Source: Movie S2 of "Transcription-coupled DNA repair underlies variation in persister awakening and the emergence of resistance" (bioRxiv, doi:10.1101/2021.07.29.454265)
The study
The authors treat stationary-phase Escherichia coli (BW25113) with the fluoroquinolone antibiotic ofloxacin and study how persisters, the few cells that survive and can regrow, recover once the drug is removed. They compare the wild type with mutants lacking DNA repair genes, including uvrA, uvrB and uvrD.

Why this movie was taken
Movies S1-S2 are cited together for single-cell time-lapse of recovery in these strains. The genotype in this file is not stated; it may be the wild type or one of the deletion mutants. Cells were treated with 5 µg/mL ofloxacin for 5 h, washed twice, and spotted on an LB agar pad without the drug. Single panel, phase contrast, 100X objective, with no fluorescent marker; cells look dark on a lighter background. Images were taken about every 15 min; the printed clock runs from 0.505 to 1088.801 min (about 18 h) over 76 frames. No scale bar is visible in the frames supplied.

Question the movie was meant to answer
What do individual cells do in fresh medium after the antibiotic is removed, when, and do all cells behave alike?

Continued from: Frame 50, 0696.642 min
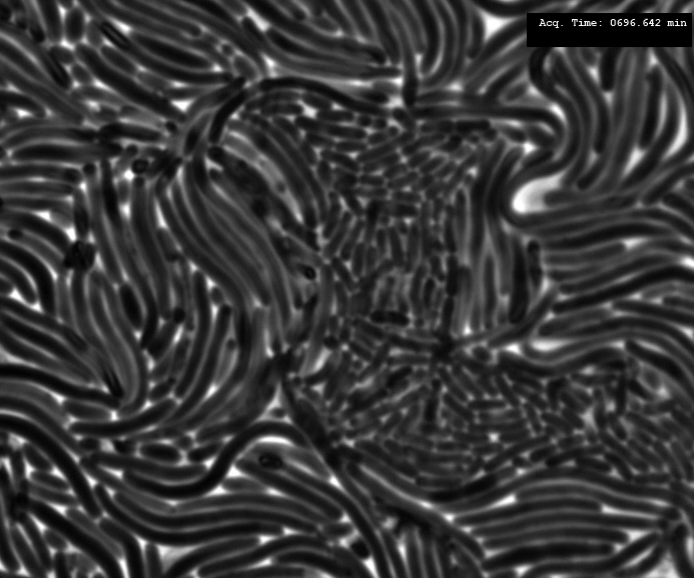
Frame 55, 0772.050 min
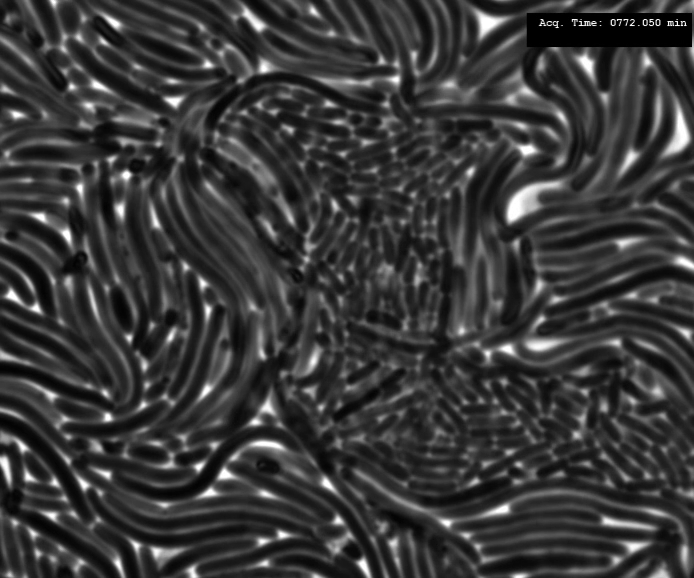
The recovered lineage is still pushing outward slowly, so its growth has not fully stopped. The filaments on its left shift away by roughly half to three-quarters of a cell width over 75 minutes. Those on its right drift the same way but less, so part of the movement is probably passive drift of the whole field. The descendants stay short and their packing changes little, consistent with approach to stationary phase and no return to filamentation.

Some growth is probably going into a second layer: in the lower patch, dark rods come to lie over the small cells, one forming a long streak by 772 minutes. That streak could be aligned cells or one undivided cell.

The surrounding filaments do not clearly lengthen or septate. Between 742 and 757 minutes, a dark bundle among them vanishes and a nearby dark clump shrinks. Tilted or stacked cells may have slipped, collapsed or left focus, so I would not call this lysis. Most filaments keep their contrast, but their viability remains unknown.

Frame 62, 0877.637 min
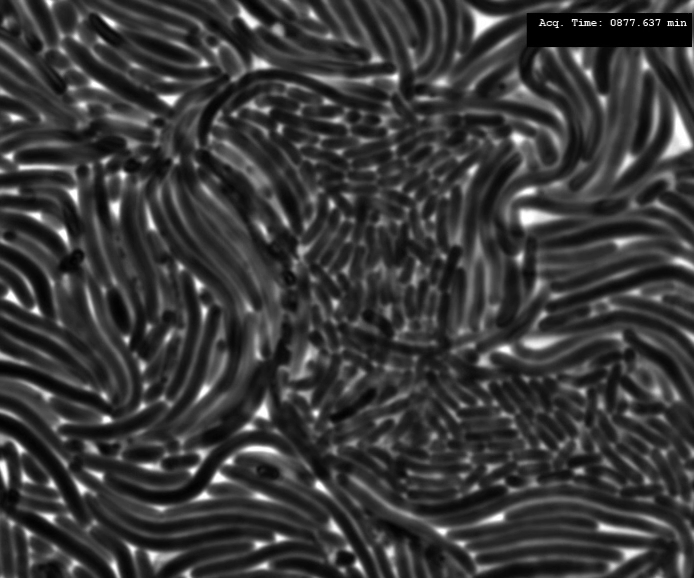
The recovered lineage is close to standstill, and the biggest change is now mechanical. Beside the upright filaments, one arrested filament is bent into a hairpin around an open pocket. By 787 minutes its bend is sharply folded and a gap opens beneath its lower arm; by 802 minutes that arm has bowed across the pocket and divided it in two, and it stays there for the next 75 minutes. A jump that stops is unlike wall growth. More probably, compression built up by earlier elongation and the expanding lineage made the arm buckle and snap into the free space. The fold is hidden by overlapping cells, so it may also have broken there.

The small descendants still push their left border outward by about half a cell width, so some growth or relaxation persists. They stay short, consistent with stationary phase. In the lower patch the long dark streak gives way to a shorter rod, which favours my reading of aligned cells over one undivided cell, although part may have left focus.

By 847 minutes a short dark rod stands out among the filaments on the far right. Late septation, fragmentation or tilting could explain it; no dividing lineage follows. The other filaments stay intact but arrested.

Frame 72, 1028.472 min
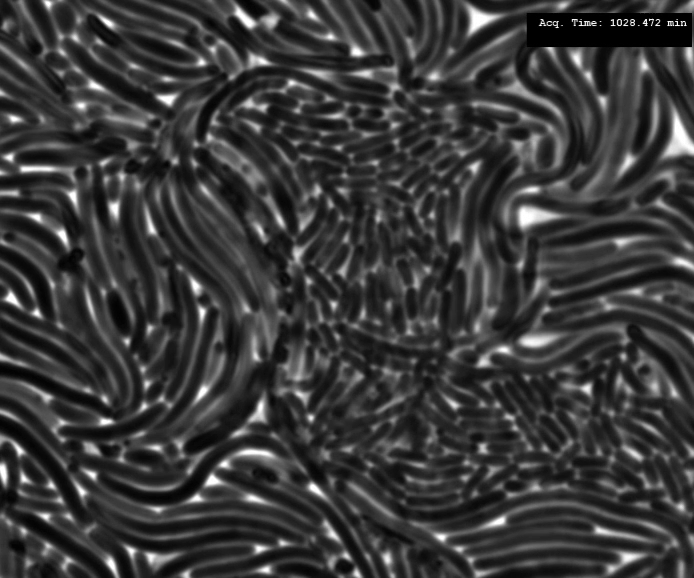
The recovered lineage is almost at rest, with only residual growth or relaxation into leftover space. Its outer border scarcely moves over 150 minutes, but short rods gradually occupy the small pocket beside the upper-right curved filament. With elongation this limited and no return to filaments, stationary phase remains the likeliest state; nutrient exhaustion is inferred.

The dark, apparently overlying cells disappear separately, a pair between about 908 and 923 minutes and the rod in the lower patch between 983 and 998, leaving packed small cells visible there. They may have tipped, slipped out of focus or lysed, so they are weak evidence for a growing second layer.

Left of the lineage, one blunt dark filament end advances by roughly a cell width, mostly before 955 minutes, through slow pushing or limited elongation. A short rod nearby loses contrast between 983 and 998 minutes, possibly late lysis. Other filaments stay intact without clear septa: no second lineage emerges, and their viability remains unresolved.

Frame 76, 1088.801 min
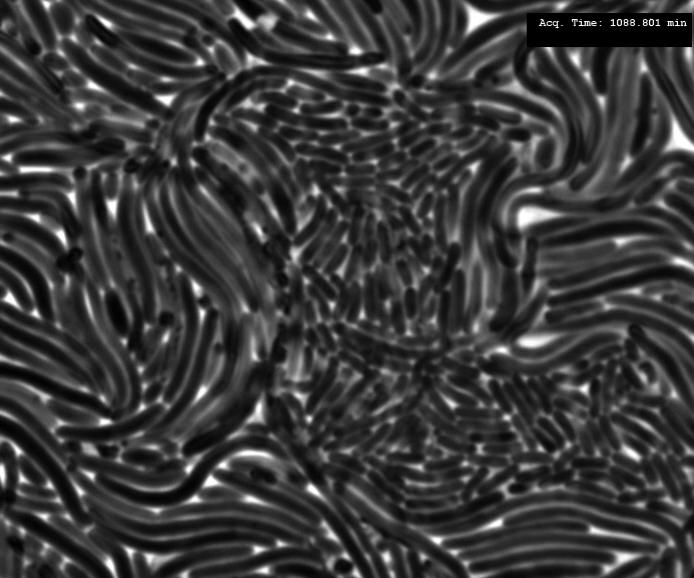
The recovered lineage has effectively come to rest: over this last hour its short rods keep almost the same packing and borders, with no clear division or return to filaments. Stationary phase, probably from local nutrient or oxygen depletion, remains the best reading. Small rearrangements continue at the edges. A wavy filament bordering the lower patch closes the light gap at its tip, mainly after about 1059 minutes, and a dark filament above the arch slides along its axis by under a cell width. Both look more like relaxation than growth. The light-centred oval at the lineage's right edge changes from a central dark body to a crescent, consistent with condensed contents shifting inside a damaged cell.

So cells that all filamented ended differently: one filament cut itself into a microcolony of short rods, while most others arrested without lysing. Resumed, repeated division, rather than elongation or intactness, distinguished recovery here. Repair and SOS decline remain inferred, and the genotype is unknown.

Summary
Ofloxacin traps gyrase and topoisomerase IV on DNA. After washout, cells must repair their chromosomes before division can succeed; other work links this damage to SOS, with SulA blocking FtsZ. These starved cells began as short, mostly intact rods. A few lysed by 23 min, and many others were elongating by 45 min. From about 79 min, side-wall growth without regular septation made filaments, which bent and buckled once they filled the space. Some ovals stayed arrested and a few cells lysed. One notched rod probably divided by 199 min, but its halves grew little. The cell that recovered can be followed from the first frame, in the central touching pair. It lagged at first, lengthening by about a quarter by 112 min while its partner nearly tripled. The partner then stalled, and the survivor grew about tenfold between 154 and 304 min, doubling roughly every 45 min, to about seventeen times its starting length. By 319 min it had cut off pieces near one end, and by 395 min it was dividing at many sites. Its descendants filled pockets, pushed neighbours aside and probably stacked until growth slowed after about 620 min. By 1089 min they were nearly at rest, probably in stationary phase. Most surrounding filaments stayed intact but arrested. SOS, repair and nutrient depletion are inferred.

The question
Largely answered for this field. Cells clearly do not behave alike: some lyse, some stay short, many filament and then arrest, and one founds a dividing population. The frames at 153.629, 289.391 and 334.642 min show its growth running far ahead of division and then the first cuts; those at 394.965, 621.228 and 1088.801 min show short descendants among undivided filaments. Division of the survivor therefore began about 5.3 h after plating and was repeated by about 6.5 h. It filamented first, and both patches of short rods come from that one filament. One survivor cannot give a survival rate. Viability of intact filaments, DNA repair and the role of uvr genes cannot be judged without markers, genotype or an untreated control.

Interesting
1. Filaments stop growing yet keep their contrast for hours beside dividing cells. They may carry unrepaired chromosomes or have lost them. The arrest is clear, its cause uncertain. In uropathogenic E. coli released from infected cells, too, some filaments grow rapidly before dividing while others do not survive (PMC9233674). Test: image nucleoids, a SOS reporter and a membrane-integrity dye, then move filaments to fresh medium.

2. The survivor was the slower starter of its pair and became narrower as it grew. It was as wide as its partner at 154 min, then narrowed by about a quarter by 304 min while the partner kept its width. A late start may have left more time for repair before replication, and its width may reset as it returns to fast growth. The lag and the narrowing are clear in this one cell, though crowding affects its apparent width; the reasons are guesses. Test: track sparse cells in microfluidic channels, measuring lag, width and nucleoid number before the first division.

3. Several cells lyse within about 23 min of reaching LB, before obvious growth. Their envelopes may already have been weakened, with refeeding or osmotic change triggering failure. I am fairly confident of lysis, not of its trigger. Test: compare untreated cells, nutrient-free pads and osmotically balanced LB using propidium iodide.

